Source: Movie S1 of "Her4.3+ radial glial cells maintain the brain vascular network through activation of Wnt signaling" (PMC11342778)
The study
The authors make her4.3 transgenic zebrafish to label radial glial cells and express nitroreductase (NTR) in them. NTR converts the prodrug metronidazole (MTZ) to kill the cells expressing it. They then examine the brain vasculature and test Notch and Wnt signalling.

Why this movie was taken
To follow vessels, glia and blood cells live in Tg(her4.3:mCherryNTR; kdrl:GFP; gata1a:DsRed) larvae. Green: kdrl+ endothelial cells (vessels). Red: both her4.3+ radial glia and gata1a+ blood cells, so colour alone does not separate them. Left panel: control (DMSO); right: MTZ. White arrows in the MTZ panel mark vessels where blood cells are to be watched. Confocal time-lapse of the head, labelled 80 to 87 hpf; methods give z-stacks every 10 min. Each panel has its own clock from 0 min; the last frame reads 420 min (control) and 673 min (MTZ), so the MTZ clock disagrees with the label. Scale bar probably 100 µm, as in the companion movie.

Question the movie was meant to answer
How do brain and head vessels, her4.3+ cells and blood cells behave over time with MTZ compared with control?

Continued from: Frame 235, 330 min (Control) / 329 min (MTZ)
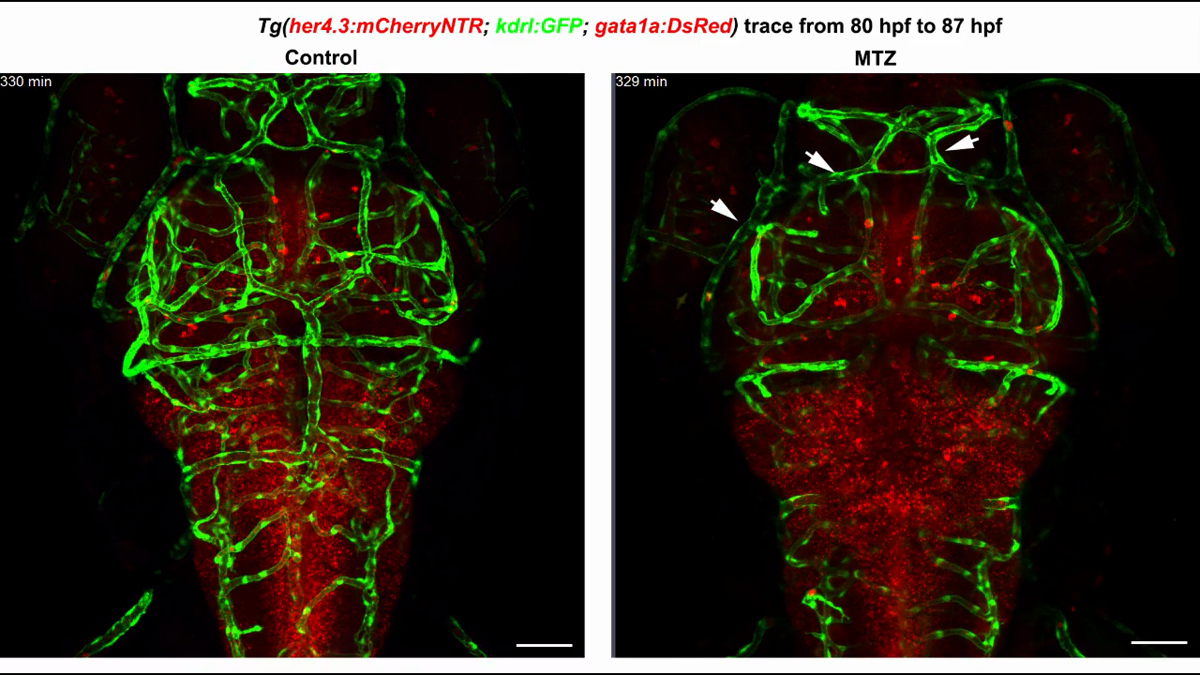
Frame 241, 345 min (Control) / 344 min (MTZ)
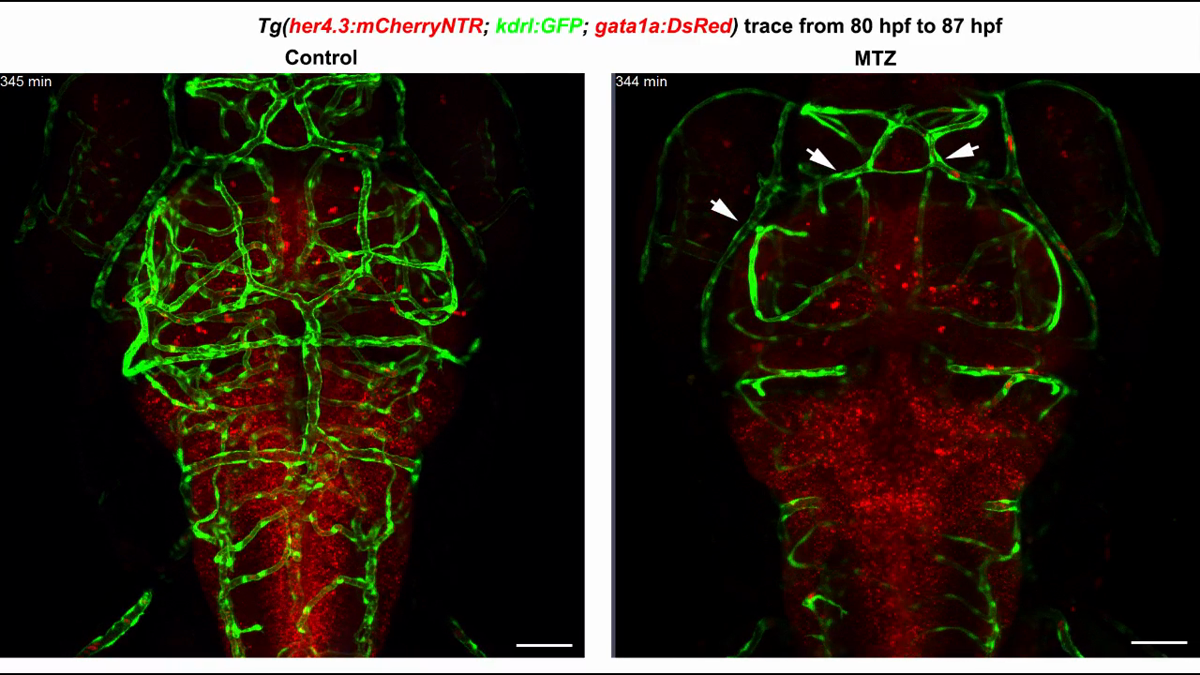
The MTZ larva loses about 40% of its remaining visible brain vessels within one interval, the sharpest drop so far, so the pause in my last note has ended. Rear hindbrain loops nearest the midline disappear or shorten, medial tectal vessels dim along their whole length, and vessel stretches around the eyes shorten too. The tectal midline glia also dim at once, by nearly a fifth. Such synchronous loss across separate territories and both labels, including vessels around the eyes, favours a change in imaged depth over endothelial regression. Yet no previously unseen deep vessel comes into view to take the place of those lost, which drift alone would lead one to expect. The transverse vessels keep their length and width, and I see no stepwise narrowing; the control network holds.

Blood cells still move: a body appears just behind one forward arrow, and the one beside the opposite eye shifts and lengthens, further weakening stalling there. The body in the medial tectal vessel is gone, but that vessel has faded too, so release cannot be separated from depth change. The rear hindbrain body remains fixed, so local adhesion or lodging is still possible.

The hindbrain glial signal stays coarsely speckled around a darker front midline, which does not fall further in this step. Injury remains plausible, but new fragmentation is not evident.

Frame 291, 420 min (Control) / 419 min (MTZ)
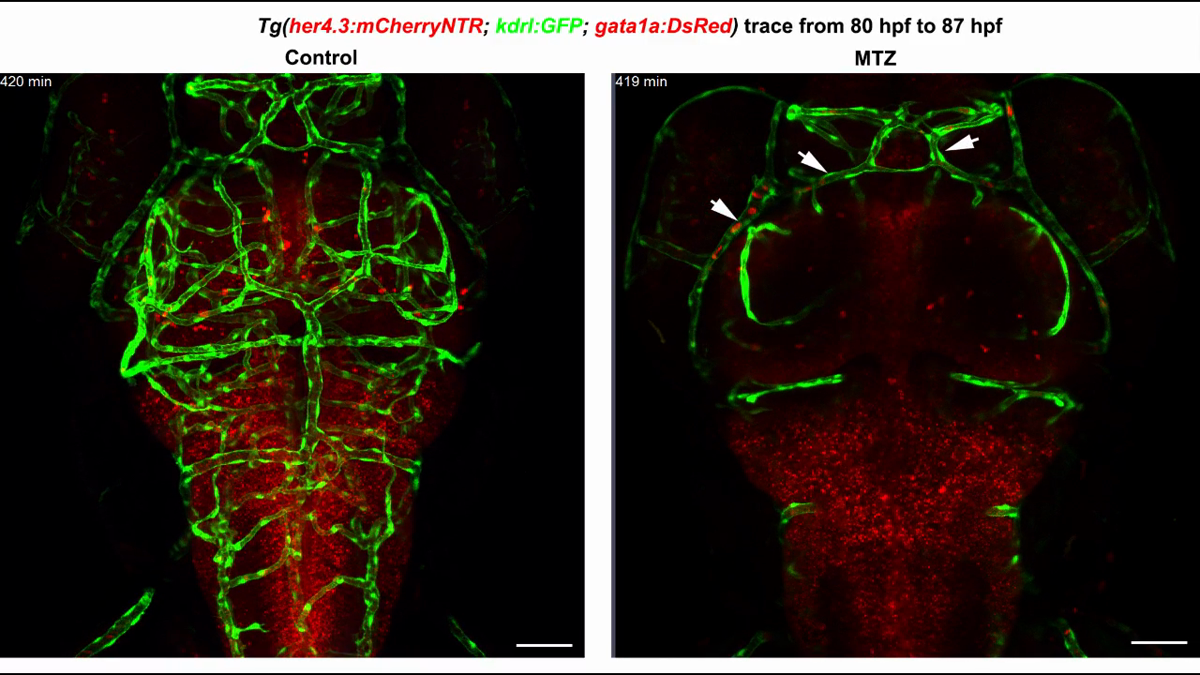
Blood cells still reach the MTZ larva's head vessels: at 419 min several compact bodies line up along the vessel at the lateral arrow, where few were visible 15 min earlier. Bodies near the forward arrows also come and go. The row could be passing cells or slow-flowing cells beginning to bunch; one time point cannot separate these.

Front hindbrain glia increasingly appear as coarse, separated specks. Their front midline signal falls by about a third between 344 and 419 min, and the bright crossband breaks up after about 375, while the sides lose little and the control stays level. Rounding or fragmenting glia, or phagocytes holding mCherry debris, would fit, so injury becomes more plausible. But paired dark areas also open beside the rear midline, probably unlabelled deeper neural tissue, so changing depth still contributes.

The remaining medial tectal vessels dim largely in place and the rear hindbrain loops drop out, so only about a fifth of the starting tectal kdrl+ area and a tenth of the hindbrain's are left, while the lateral tectal arcs and transverse vessels persist. Dimming in place is not retraction; it suits a depth change or collapse of the whole vessel. The brain's outline is now about a tenth broader, as deeper sectioning would give, yet no new deep vessels appear within it. The rear loop's fixed body disappears with its vessel, leaving lodging unresolved. The control keeps its network and continuous glial midline.

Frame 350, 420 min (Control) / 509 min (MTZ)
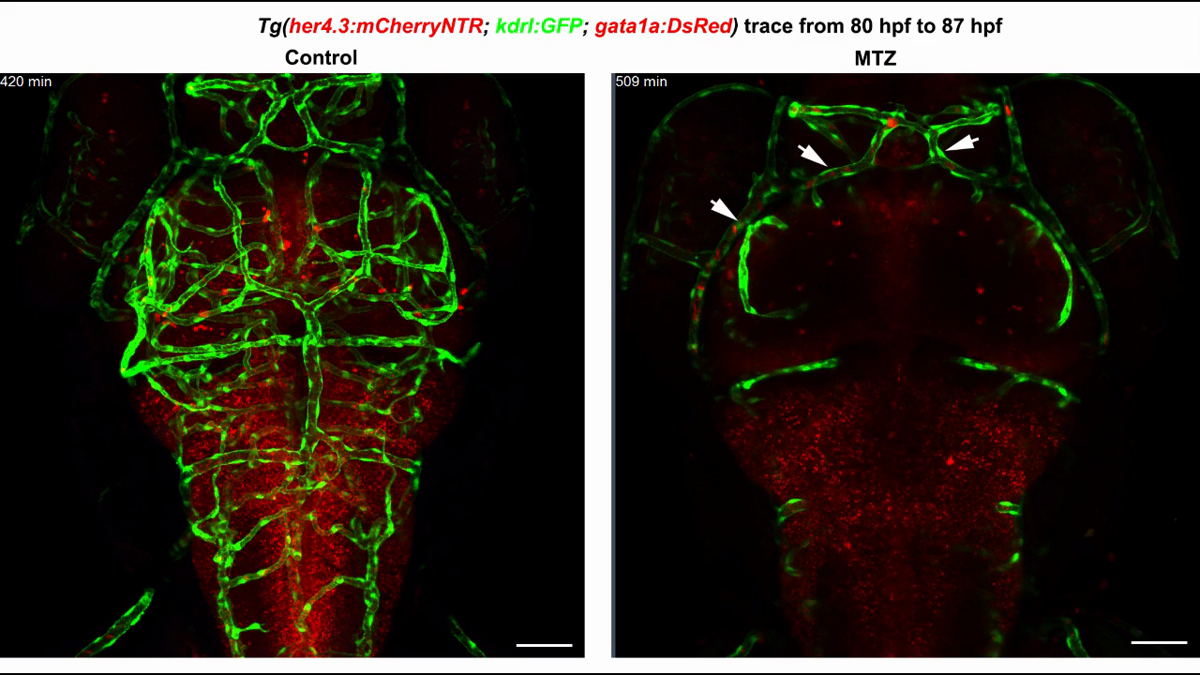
Radial glial signal falls further in the MTZ hindbrain, by about a third at the front midline between 419 and 509 min, but this last frame exaggerates the loss. The drop is gentle until 494 min, then sudden at 509, when the transverse vessels also shorten at their medial ends and the slender vessel joining the two forward-arrow vessels, outside the brain, nearly disappears. Loss of such separate structures in one step points to a change in depth or detection. The earlier, slower dimming, with the vessel ends holding, suits glial death with debris clearance better, although bleaching and the opening of deeper, unlabelled midline tissue could contribute.

One larger body in the front hindbrain brightens and creeps steadily forward relative to the lateral loops, roughly 45 µm in 90 min if the bar is 100 µm. That slow travel through tissue suits a phagocyte loaded with mCherry debris better than a flowing blood cell.

The row of blood cells at the lateral arrow has largely dispersed by 449 min, so it was not a lasting plug. Other bodies come and go near the forward arrows, and a large one sits in the anterior vessel at 509 min. The control is held at 420 min, so these later changes lack a matched comparison.

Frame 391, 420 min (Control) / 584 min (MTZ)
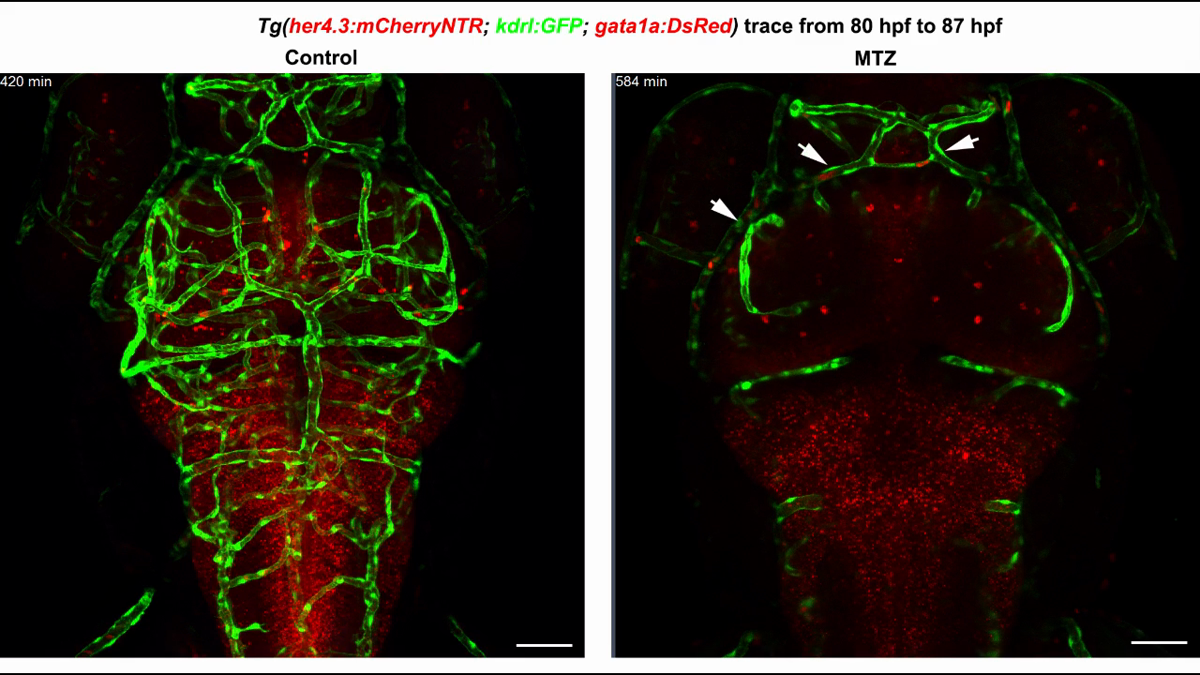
Glial debris is probably being moved around the MTZ brain by phagocytes. In the tectum, one compact body moves toward the midline by roughly 60 µm over 75 min if the bar is 100 µm, mostly in a single 15-min step, while another shifts outward after 554 min; two on the opposite side barely move. This mix of slow travel and rest suits microglia, which in other work are established in the larval brain by 4 dpf [PMC9386030], but the shared label cannot identify them. The large front hindbrain body moves sideways until about 539 min and then stays put, so its steady forward creep has given way to a pause.

The hindbrain glial specks rise, dip at 569 and rise again by 584 min. The transverse vessel ends and the slender vessel between the forward arrows fade and return with them, so these swings are changes in depth or detection, since neither glia nor vessels regrow in 15 min. But with those vessels back at their earlier length, glial signal is still about a fifth below its 419-min level. The underlying decline is therefore probably real, whether from glial loss or bleaching.

The other lateral tectal vessels and lateral hindbrain loops persist without progressive retraction. Blood cells keep changing places near the forward arrows, so movement continues there. The control remains held.

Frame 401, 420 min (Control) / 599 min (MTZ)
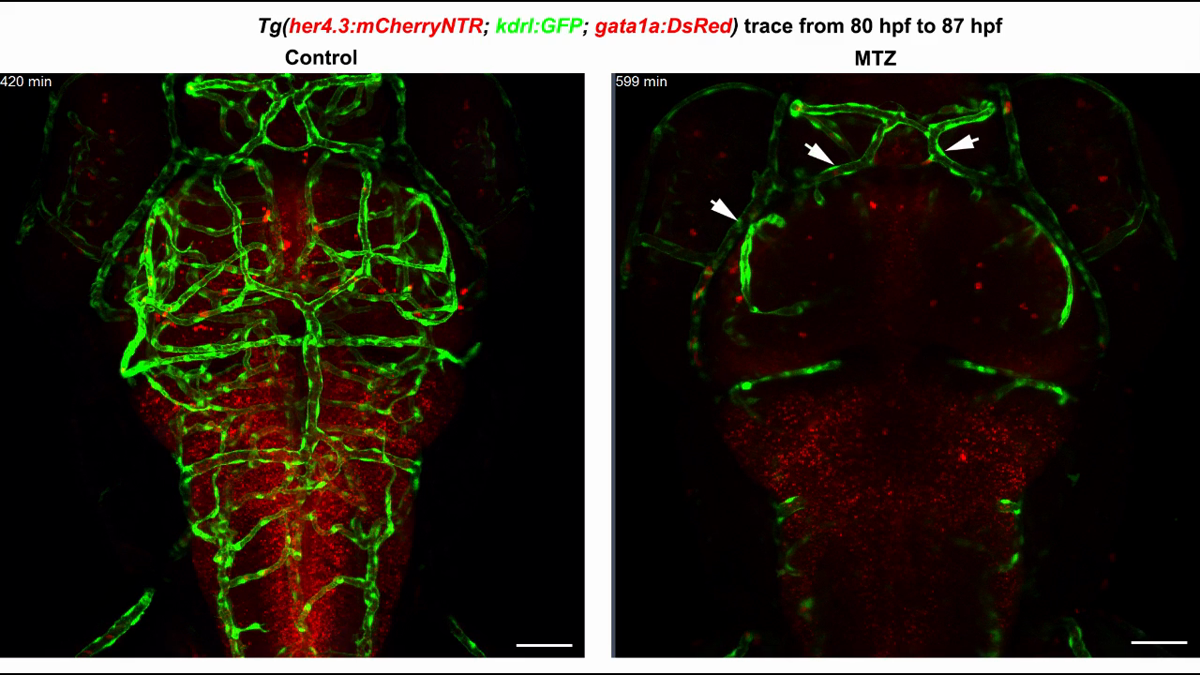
Radial glia in the MTZ hindbrain lose about a quarter of their visible signal in this single interval, but sudden mass death is unlikely. The specks fade most at the midline and in the band between the lateral vessels, while the sides stay speckled. The hindbrain vessel stubs and the transverse vessels also shorten at their medial ends, on both sides at once, and the slender vessel between the forward arrows, outside the brain, breaks from view. Endothelial retraction would not be expected to match glial loss so closely in separate places, so the imaged plane has probably moved deeper again. This repeats the dip at 569 min, when all of these faded and then returned.

The large front hindbrain body stays bright and nearly fixed, as expected of a resting, debris-filled phagocyte. In the tectum, some bodies hold their place while others fade or vanish, including one near the midline, so disappearance need not mean migration.

Blood cells mostly clear from near the forward arrows, leaving small remnants, while bodies lie along the vessel behind the lateral arrow, so they still move there.

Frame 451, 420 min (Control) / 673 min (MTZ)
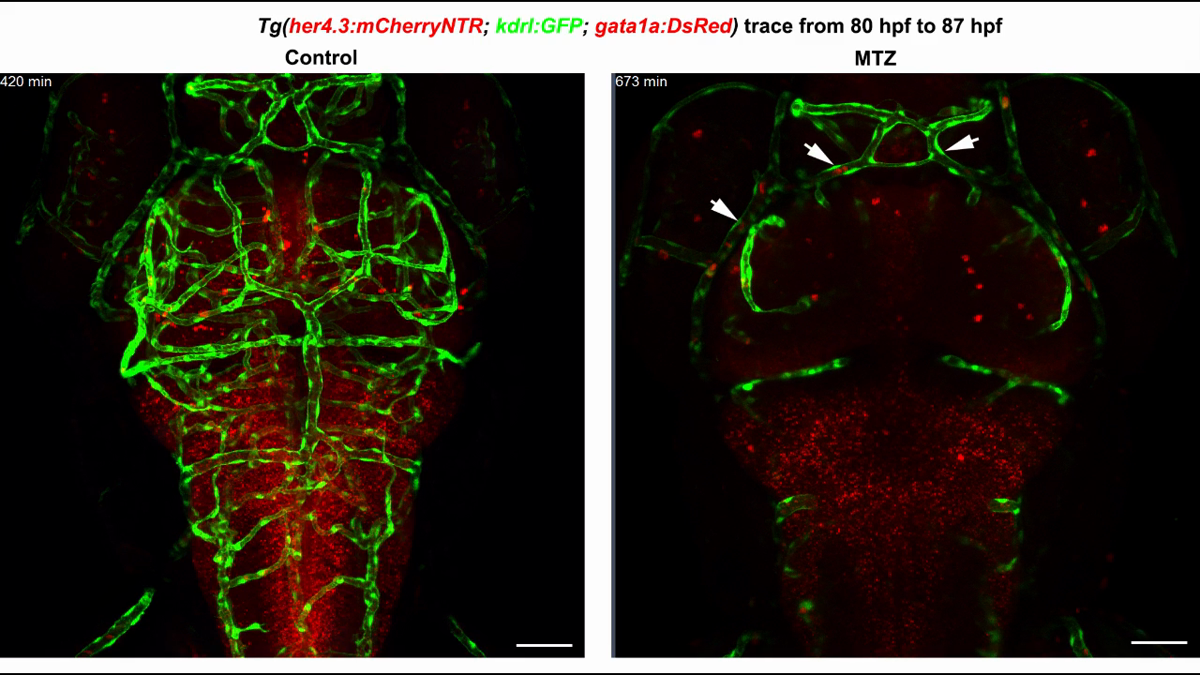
Radial glial signal recovers only partly across the MTZ hindbrain. It steps up at 614 min, with some return toward the front midline, then wavers without growing and ends about 15% below its 584-min level. The medial ends of the transverse vessels and the slender vessel between the forward arrows return in the same step. Cleared glia and lost vessels could not regrow in 15 min, so the drop at 599 min was mostly changing depth or detection. Yet with vessel ends back where they were at 584, the glia stay dimmer, so a slow decline continues beneath the swings; bleaching could contribute, and the surviving speckle cannot separate healthy glia from retained debris.

Four bodies line up in one half of the tectum by 614 min and then barely move for an hour, two of them near places occupied in most frames since about 479 min. Resting phagocytes would fit, but blood cells lodged in a vessel out of view are also possible. Another sits at the visible end of the opposite tectal vessel for the same hour, where local stalling or adhesion is plausible. The large hindbrain body stays put.

The remaining endothelial tubes show no progressive retraction, but none of the medial tectal or hindbrain vessels lost earlier comes back. Blood cells keep changing places near all the arrows, so movement there lasts to the end, without a matched control.

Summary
Radial glia lie along the brain's ventricles and send processes toward its surface, where they can signal to nearby endothelial cells. MTZ should kill the NTR-expressing glia and so test what vessels need from them. At 0–30 min both larvae have a connected, lumenized kdrl+ network, equally bright glial signal and moving blood cells. The control stays largely intact to 420 min. In the MTZ larva, midbrain vein junctions disappear at 105–120 min, the hindbrain midline vein by about 210, and most medial tectal and hindbrain vessels by about 390, leaving about a fifth of the visible tectal vessel area and a tenth of the hindbrain's. Vessels around the eyes and forebrain persist, and blood cells keep changing places there to 673 min. Hindbrain glial signal coarsens and falls from about 255 min: it is down by nearly 40% at 419 min, against about 13% in the control, and by nearly 60% at the end.

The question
With MTZ, most visible brain vessels are lost as glial signal declines, while head vessels outside the brain persist and still carry blood cells (compare 0, 299, 419 and 673 min). The control keeps its vessels and continuous glial midline. This fits vascular regression after glial injury without general circulatory arrest. In favour, the loss is confined to the brain, no deep vessels come into view to replace those lost, and in the study's companion movie a second MTZ larva loses a similar set of vessels. Against, loss begins at the dorsal crest, lumens stay wide to their ends, and the brain's outline broadens by about a tenth (control about 3%), as in deeper sectioning. Late on, a forebrain vessel, the transverse vessel ends and the glial signal fade together and return within 15 min, so depth or detection does vary. Both causes may act. Glial decline is measured, but glial death is not, and flow speed and flow within vanished vessels cannot be judged. One fish per condition, conflicting clocks and no control after 420 min limit the comparison.

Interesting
Vessel loss is regional: brain vessels vanish while those around the eyes and forebrain persist. Brain endothelium may depend locally on glia, or dorsal tissue may have left the stack. This contrasts with the spinal cord, where ablating radial glia causes excess venous sprouting [PMC5123865]. Confidence is high in the pattern, low in the cause. Full-depth stacks with a fixed landmark, plus an endothelial nuclear or death reporter, would decide.

Vessels begin disappearing at about 105 min, before glial signal visibly falls at about 255 min. Stressed glia might stop supporting vessels before losing mCherry, though drift or direct MTZ toxicity could also explain this. Confidence is low. Test with a glial death reporter, Wnt and Notch reporters, and MTZ given to NTR-negative siblings.

Some compact bodies creep through the MTZ tectum and hindbrain, then rest for an hour or more. They could be microglia carrying glial debris, or slow or lodged blood cells. Confidence is low to moderate. Imaging an mpeg1 reporter without gata1a:DsRed, with the stack times verified, would separate these.

